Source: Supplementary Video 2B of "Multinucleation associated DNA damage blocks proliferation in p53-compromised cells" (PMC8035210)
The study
The authors disturb mitosis in non-transformed human RPE1 cells with drugs, which yields daughter cells with normal, misshapen, micronucleated or multinucleated nuclei, and follow single cells to compare DNA damage and cell cycle progression.

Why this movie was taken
It belongs to a set of three (2A DMSO control; 2B and 2C CENP-E inhibitor). This one is the inhibitor-treated example listed as following a normal nucleus; which nucleus in the field is meant is not marked. Live RPE1 cells expressing p21-GFP (used as a G1 marker) and mRuby-PCNA (nuclear foci mark S phase) were treated with CENP-E inhibitor (GSK923295, 10 nM) for 16 h and washed; imaging began 10 h later. Panels: p21-GFP top left, mRuby-PCNA top right, widefield lower left, merge lower right (p21 apparently green, PCNA red). 40x objective; 29 frames, printed clock 00:00 to 14:00 (h:min), about 30 min apart. The scale bar length is not stated for the movie.

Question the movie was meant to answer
After the inhibitor is removed, how do p21 level and nuclear PCNA pattern behave over time in a cell with a normal nucleus?

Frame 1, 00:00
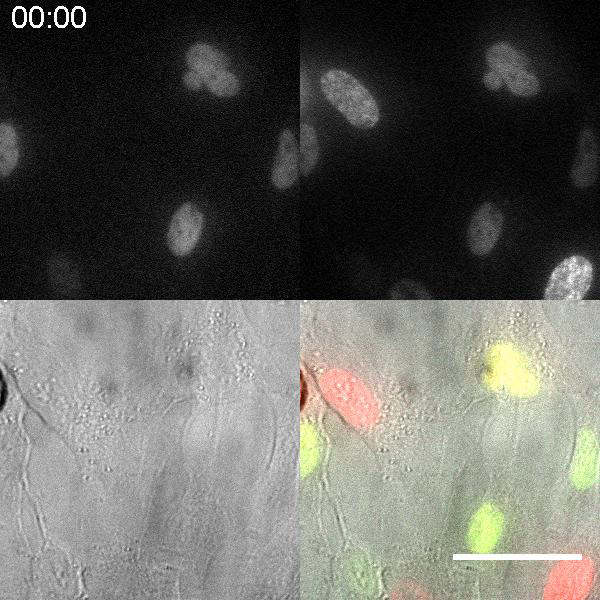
These RPE1 cells are recovering from a disturbed mitosis. CENP-E is the kinesin that carries stray chromosomes to the spindle equator, and inhibiting it leaves some near the poles, so daughters can inherit the wrong chromosomes or build abnormal nuclei. The experiment asks whether a daughter with a normal nucleus still moves from G1 into S phase. p21 restrains cyclin-CDK activity and so holds cells in G1; in other work on this kind of reporter cell it is undetectable in S phase, and only cells that clear it start replicating (PMC5364389). PCNA is the sliding clamp of DNA polymerase, spread evenly in the nucleus until replication gathers it into foci.

At ten hours after washout the population is not synchronous. Several nuclei, including a smooth oval one in mid-field, hold clear p21 with dim, fairly even PCNA, as expected in G1, though p21 alone cannot separate ordinary G1 from a longer arrest. Two larger nuclei have bright, granular PCNA and no detectable p21, which fits S phase, most convincingly in the brighter one at the field's edge. Another nucleus, only partly in view, has neither p21 nor bright PCNA, so it may be a G1 cell already free of p21. One lobed nucleus carries both proteins without obvious foci, so it is probably a misshapen nucleus in G1. Beside the elongated granular nucleus, the rim of a rounded cell is just visible, probably a cell in mitosis. Both the p21-positive oval nucleus and the elongated S-phase nucleus look normal, so shape alone does not identify the followed cell.

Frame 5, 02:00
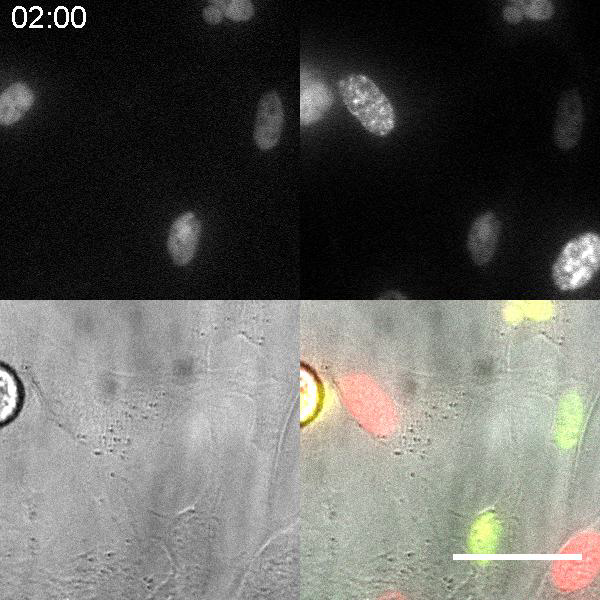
Two cells are advancing through S phase while their p21-positive neighbours hold back. In the elongated nucleus that lacked p21, mRuby-PCNA goes from fine granules to distinct bright foci, mainly after 01:00. This firms up the earlier tentative S-phase call. In the brighter edge nucleus, PCNA gathers into coarser patches. In other work, replication moves from many small sites early in S to fewer, larger ones later as heterochromatin is copied, so this second cell is probably further along. Refocusing alone is unlikely, because nearby G1-like nuclei gain no foci.

The oval mid-field nucleus keeps its p21 and its dim, diffuse PCNA, so it has shown no S-phase entry. Two hours is too short to tell slow G1 from arrest. The lobed nucleus also retains both proteins without foci as its cell migrates out of view. Beside the rounded cell, out-of-focus PCNA glow makes the neighbouring p21-positive nucleus's PCNA unreliable.

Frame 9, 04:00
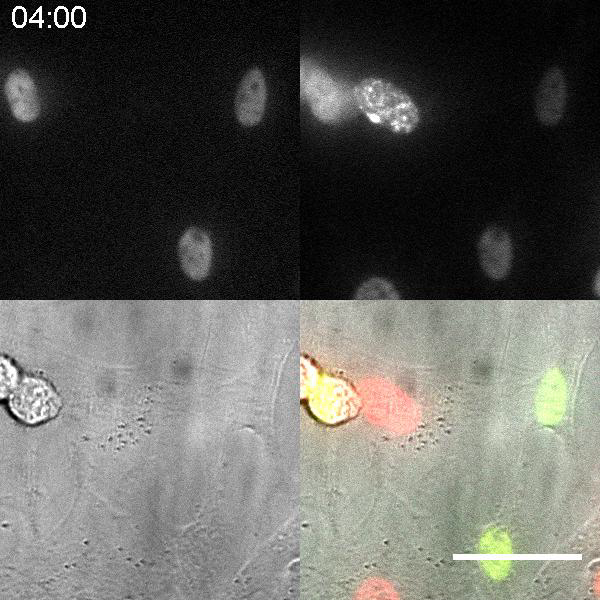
The population is now visibly passing through mitosis as well as S phase. The rounded cell lines up its chromosomes, visible without label as a bar across the cell at 03:00 and 03:30, and by 04:00 it has split into two daughters still pressed together. It can therefore form a plate and divide after washout, though the widefield view cannot exclude a few missegregated chromosomes. Its rounded rim was already at the field's edge at 00:00, so it stayed round for at least three and a half hours; a control cell in the companion DMSO movie rounds and divides within about an hour. This looks like a prolonged, checkpoint-held mitosis, but its cause is not reported. Residual inhibitor is possible, although in HeLa cells alignment begins to recover within 30 minutes of washout (PMC4673239), so an altered chromosome set or imaging stress also fits.

Next to it, the elongated nucleus moves deeper into S phase. Its PCNA foci become fewer and coarser, and one large patch forms at the nuclear edge from about 02:30 and persists. That suits heterochromatin copied in mid to late S; the inactive X of these female cells is one possible source.

The oval mid-field nucleus still holds p21 and even, focus-free PCNA, so it shows no S-phase entry. Another p21-positive nucleus has gained about a third more p21 since the start, so its restraint is strengthening. The lobed and brightest S-phase nuclei leave view, their outcomes unseen.

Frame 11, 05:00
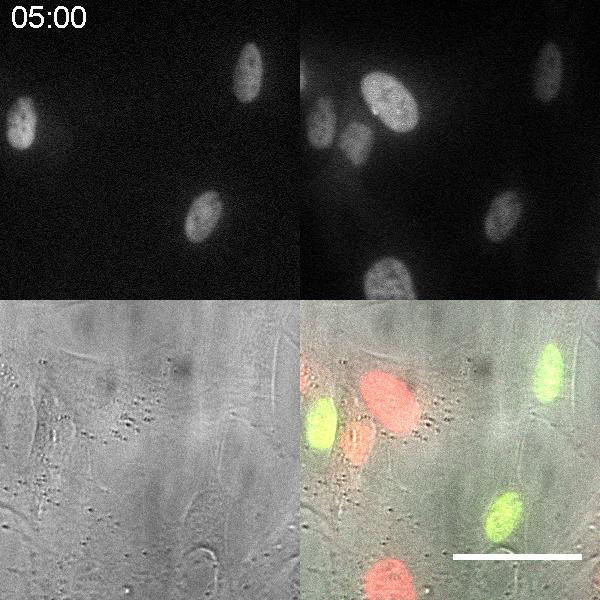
The elongated nucleus is finishing DNA replication and probably entering G2. Its PCNA foci largely fade by 04:30 while the big patch at the nuclear edge is still bright, and by 05:00 the clamp is nearly even, with only a small spot left at that edge. As the last forks finish, PCNA is unloaded and spreads back through the nucleus, and this order marks the patch as late-replicating chromatin. Defocus is unlikely, since the nuclear outline is sharp. Its p21 is still near background, so bright, even PCNA with almost no p21 separates this nucleus from the G1-like ones.

A second cell seems to be starting S phase. The p21-negative nucleus at the field's edge, only partly in view since 00:00, has grown steadily brighter in PCNA, and its smooth signal is becoming textured. In other work a rise in this PCNA reporter marks S-phase onset (PMC5464964), so a cell without detectable p21 is probably entering replication.

Beside the elongated nucleus, the divided cell's daughters flatten by 04:30. One daughter in view has by 05:00 formed a small nucleus with diffuse PCNA and little or no p21, so being newly in G1 does not require high p21 at once. With the mitotic glow gone, the neighbouring p21-positive nucleus can be read: its PCNA is dim and even. The oval mid-field nucleus, slightly displaced and turned, also stays G1-like.

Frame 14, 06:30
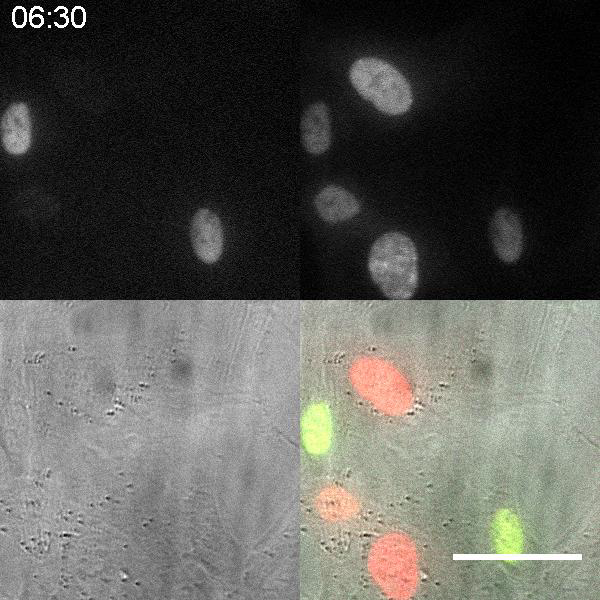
The elongated nucleus has now finished replication: the last PCNA spot at its edge is gone by 05:30, and the clamp stays bright and even through 06:30. An hour without foci makes G2 the best reading, since a pause between replication waves would probably not clear every site for this long. A trace of p21 now outlines this nucleus, only about 6% of the level in the oval G1-like nucleus but absent while it was replicating. In unperturbed RPE1 cells p21 also returns at low level in G2 (PMC5364389), so this suits a cell whose S-phase destruction of p21 has ended.

The p21-negative nucleus that has been at the field's edge since the start now moves further in, beside the daughter cell, and is clearly in S phase. Its PCNA gathers into interior and edge patches from 05:30 while its overall PCNA is still climbing, so it is probably early in S phase. It is a different cell from the bright S-phase nucleus that left earlier. p21 was already undetectable before its foci appeared, so this cell entered replication from a p21-low state.

The daughter nucleus migrates away from its neighbours with diffuse PCNA and only a trace of p21, so this G1 cell has built up little of the inhibitor in its first two hours or so.

The oval mid-field nucleus rotates but keeps p21 and focus-free PCNA, as does the nucleus at the field's edge. A third p21-positive cell moves out of view with p21 about 40% higher than at the start, its fate unseen.

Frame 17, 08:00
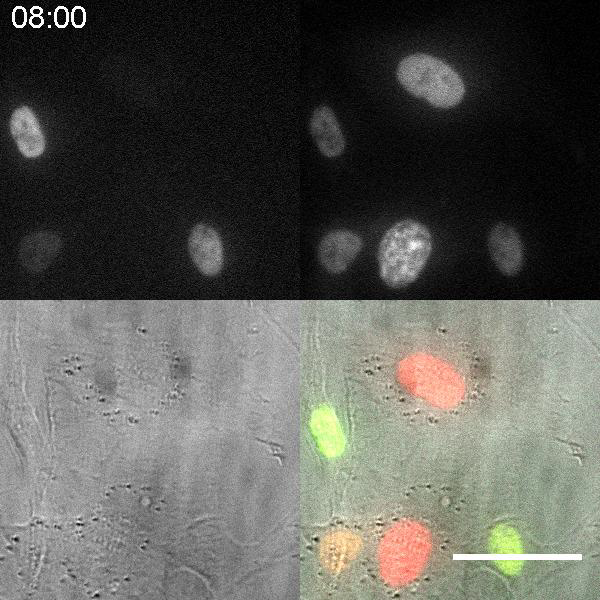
The young daughter cell is building up p21 as it settles into G1. Its p21-GFP rises from a trace at 06:30 to a clear nuclear signal by 08:00, roughly four hours after division, reaching about a third of the oval nucleus's level. PCNA stays diffuse and nuclear size changes little. In unperturbed RPE1 cells p21 also rises after mitosis, and about a fifth go on to a high-p21 G1 arrest (PMC5364389), so this could be a normal early-G1 rise or the start of a stress response; the movie does not yet separate them.

Beside it, the p21-negative S-phase nucleus shows more loaded PCNA. Patches on a fairly even background at 06:30 become many bright foci and clusters by 08:00, as more clamps gather at active replication sites, which suits mid S phase.

The elongated nucleus keeps bright, even PCNA and its steady trace of p21, consistent with continuing G2 without mitosis. The oval mid-field and edge nuclei still hold p21 without foci, so neither has entered S phase in eight hours of viewing.

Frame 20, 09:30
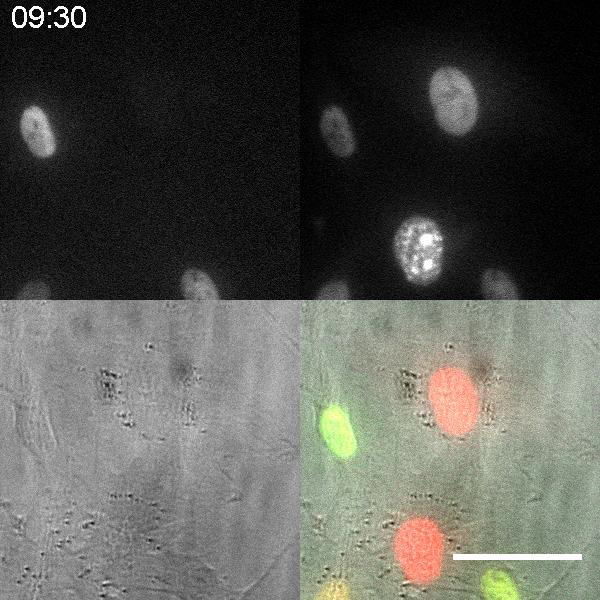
The S-phase nucleus is moving from mid into late replication. The numerous foci of 08:00 give way to two large, very bright PCNA patches, prominent by 09:00, with smaller foci persisting and a third compact patch clear near the rim by 09:30. Clamps are probably concentrating where blocks of heterochromatin replicate together; p21 remains undetectable throughout, as expected while the cell copies DNA.

The nucleus that finished replication earlier turns but keeps bright, even PCNA and the same faint trace of p21, which is not climbing. It has now gone about four hours without foci or mitosis, a full but not clearly abnormal G2, and nothing suggests a p21-driven G2 arrest.

The daughter nucleus keeps diffuse PCNA while its p21 climbs steadily, to nearly half the oval nucleus's level by 09:00, but it is leaving view, so its G1 choice may go unseen. The two established p21-positive nuclei retain p21 without foci, though one is also partly out of view. Prolonged G1 or arrest looks more likely for them, but neither is proved, and such high-p21 arrest also occurs in some unperturbed RPE1 cells (PMC5364389).

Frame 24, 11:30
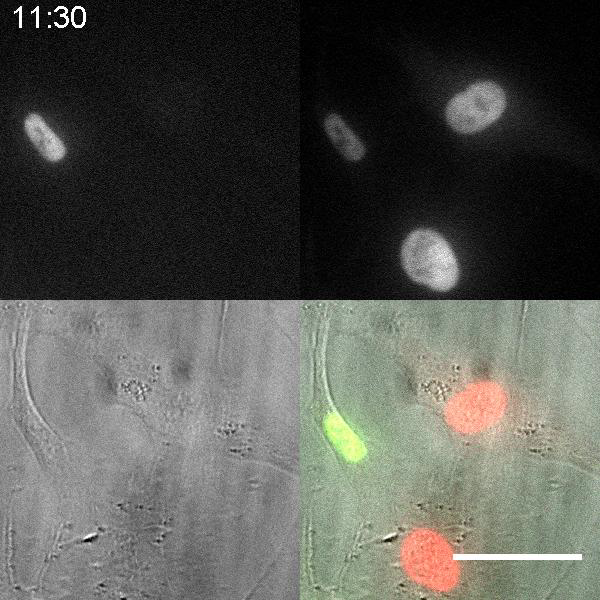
The second S-phase nucleus completes DNA replication and probably enters G2. Its fine PCNA foci thin out by 10:00 while two large patches are still bright. By 10:30 one small spot remains, and by 11:00 to 11:30 the clamp is bright and nearly even. This repeats the order seen in the first nucleus, with scattered sites clearing before the large, probably heterochromatic blocks. The nuclear outline stays crisp, so PCNA unloading explains the loss better than defocus. p21 remains undetectable, so finishing S phase has brought no p21 rise here, unlike the trace that appeared in the first nucleus.

The nucleus that finished earlier turns and shows a notch in its outline, still with even PCNA and a faint, steady p21 trace. Six hours without foci or mitosis is not clearly a delay, because a control cell in the companion DMSO movie takes about as long, five and a half to six hours, from its last foci to rounding.

The p21-positive nucleus still in view narrows as its cell elongates, keeping p21 and dim, focus-free PCNA. The other established p21-positive nucleus and the daughter have left view, their G1 fates unseen.

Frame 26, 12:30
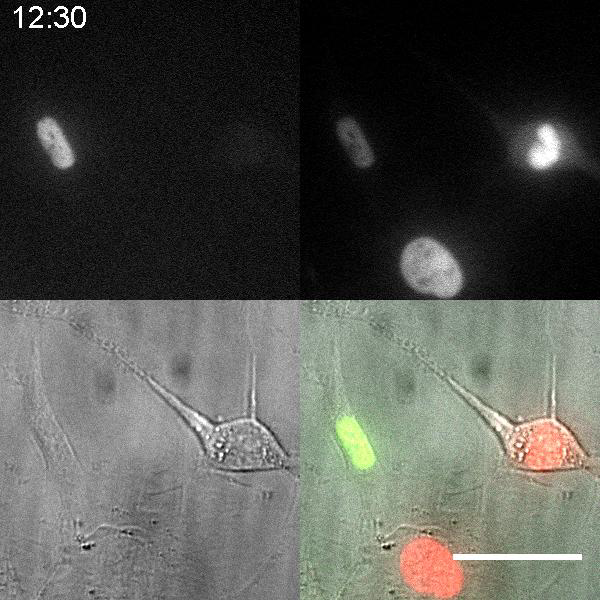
The cell that finished replication first is pulling itself in, most likely to enter mitosis. By 12:00 its nucleus is smaller and cleft, and by 12:30 the flat cell has contracted into a compact body tethered by thin processes, while PCNA fills a small, very bright, bent nucleus. In mitotic rounding, actomyosin contracts as adhesions let go, and the nucleus becomes thicker, so the brighter PCNA probably reflects compaction rather than new protein. Most PCNA is still confined to the nucleus, so the envelope has probably not yet broken down. Stress contraction or early cell death could look similar, and spread of PCNA through the cell followed by division would settle it. Its nucleus can be followed without a break from S phase, so it is leaving a G2 of about seven hours. Its faint p21 trace persists rather than being newly induced, allowing for the thicker cell.

The other replicated nucleus keeps even PCNA without p21, consistent with G2. The p21-positive nucleus still shows no foci.

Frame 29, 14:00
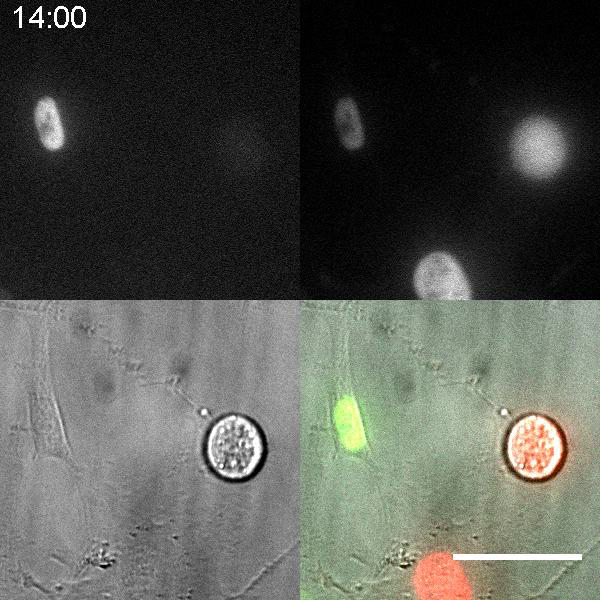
The compact cell has very probably entered mitosis rather than dying. By 13:00 it is a smooth sphere with no blebbing, and its PCNA has spread from the small bright nucleus through the whole cell at lower intensity. This means the nuclear envelope has broken down and the unloaded clamp has mixed with the cytoplasm. Its faint p21 signal spreads through the cell too; in other work p21 is not destroyed in mitosis and passes to the daughters (PMC5364389), though autofluorescence of a thick round cell could add to it. It stays round for at least an hour, its last tether thinning and breaking up, with no clear chromosome plate or division by 14:00. It may still be aligning chromosomes or be held by the spindle checkpoint, but its outcome is unseen.

The other replicated nucleus keeps even PCNA with no clear p21, about three hours into probable G2. The p21-positive nucleus has raised its p21 by about a fifth since 05:00, still without PCNA foci, so its G1-like state deepens to the end, whether reversible or not.

Across the movie, the cells seen replicating lacked detectable p21, one began S phase from a p21-low state, and no p21-high nucleus was seen entering S. The legend describes PCNA foci in the normal nuclei, so the elongated nucleus, tracked from S phase to probable mitosis, is the best candidate for the followed cell, with the second replicating nucleus also possible.

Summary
RPE1 cells enter S phase when CDK activity overcomes inhibitors such as p21. PCNA then clamps onto DNA at replication sites, and it is released as replication ends. Ten hours after CENP-E inhibitor washout, cells occupied different cycle stages. An elongated p21-negative nucleus had granular PCNA at 00:00 and coarse foci by 04:00. It lost its last focus by 05:30, then kept even PCNA and a steady trace of p21, rounded from 12:30, and very probably entered mitosis by 13:00, still undivided at 14:00. A neighbouring cell, round from 00:00 or earlier, aligned chromosomes at 03:00 to 03:30 and had divided by 04:00. Its visible daughter steadily gained p21. A second p21-negative nucleus, at the edge from the start with dim, even PCNA, probably began S phase by about 05:00 and finished by about 11:00. Meanwhile p21-positive nuclei kept dim, focus-free PCNA: the mid-field oval one with steady p21 until it left view, another to the end with rising p21. Thus cycling and G1-like cells coexisted, though the movie does not show that p21 caused the difference.

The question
The movie answers it well if the elongated nucleus is the intended one, which is likely because the legend describes PCNA foci in normal nuclei. In it p21 is undetectable through S phase while PCNA goes from granules (00:00) to foci (04:00). PCNA is then even (05:30, 08:00, 11:30) while a p21 trace, about 6% of the oval nucleus's level, appears and stays flat, and finally both spread through the mitotic cell (13:00 to 14:00). That is a cell cycling on despite earlier inhibitor treatment, much like the DMSO control nucleus of movie 2A, which also goes through foci, even PCNA and division. The second replicating nucleus would give the same answer and adds a probable S-phase entry from a p21-low state. The oval nucleus, with persistent p21 and no foci (00:00, 04:00, 08:00), would instead imply prolonged G1 or arrest. The target is unmarked, no fall of p21 from a high level at S entry was seen, and the mitoses before imaging are unknown.

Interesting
1. The elongated nucleus gained a trace of p21 once its foci cleared, and the second nucleus showed none in its first hours of G2. In unperturbed RPE1 cells p21 returns at variable low levels in G2 and is inherited by daughters (PMC5364389). This G2 lasted about seven hours, against five and a half to six in one control cell, too little to call a delay. The trace is measurable but faint; its cause is a guess. Follow many treated and control cells from S-phase exit into the daughters' G1, with a DNA damage marker.

2. Large PCNA patches outlasted scattered foci in both replicating nuclei: one at the edge in the first, two or more in the second. They probably mark late-replicating heterochromatin, perhaps including the inactive X. Late timing is well supported, but identity and any link to aneuploidy are guesses. Combine EdU with H3K27me3 staining, XIST RNA FISH and chromosome counting.

3. The neighbouring cell stayed round for at least three and a half hours, against about an hour or less in the control, and its daughter then raised p21 from almost nothing to nearly half the oval nucleus's level by five hours after division. A post-mitotic p21 rise also occurs in unperturbed RPE1 cells (PMC5364389), so a link to the long mitosis is only a guess. Both timings are well supported. Follow both daughters longer, relating mitotic duration to p21 and S-phase entry, with and without p53.

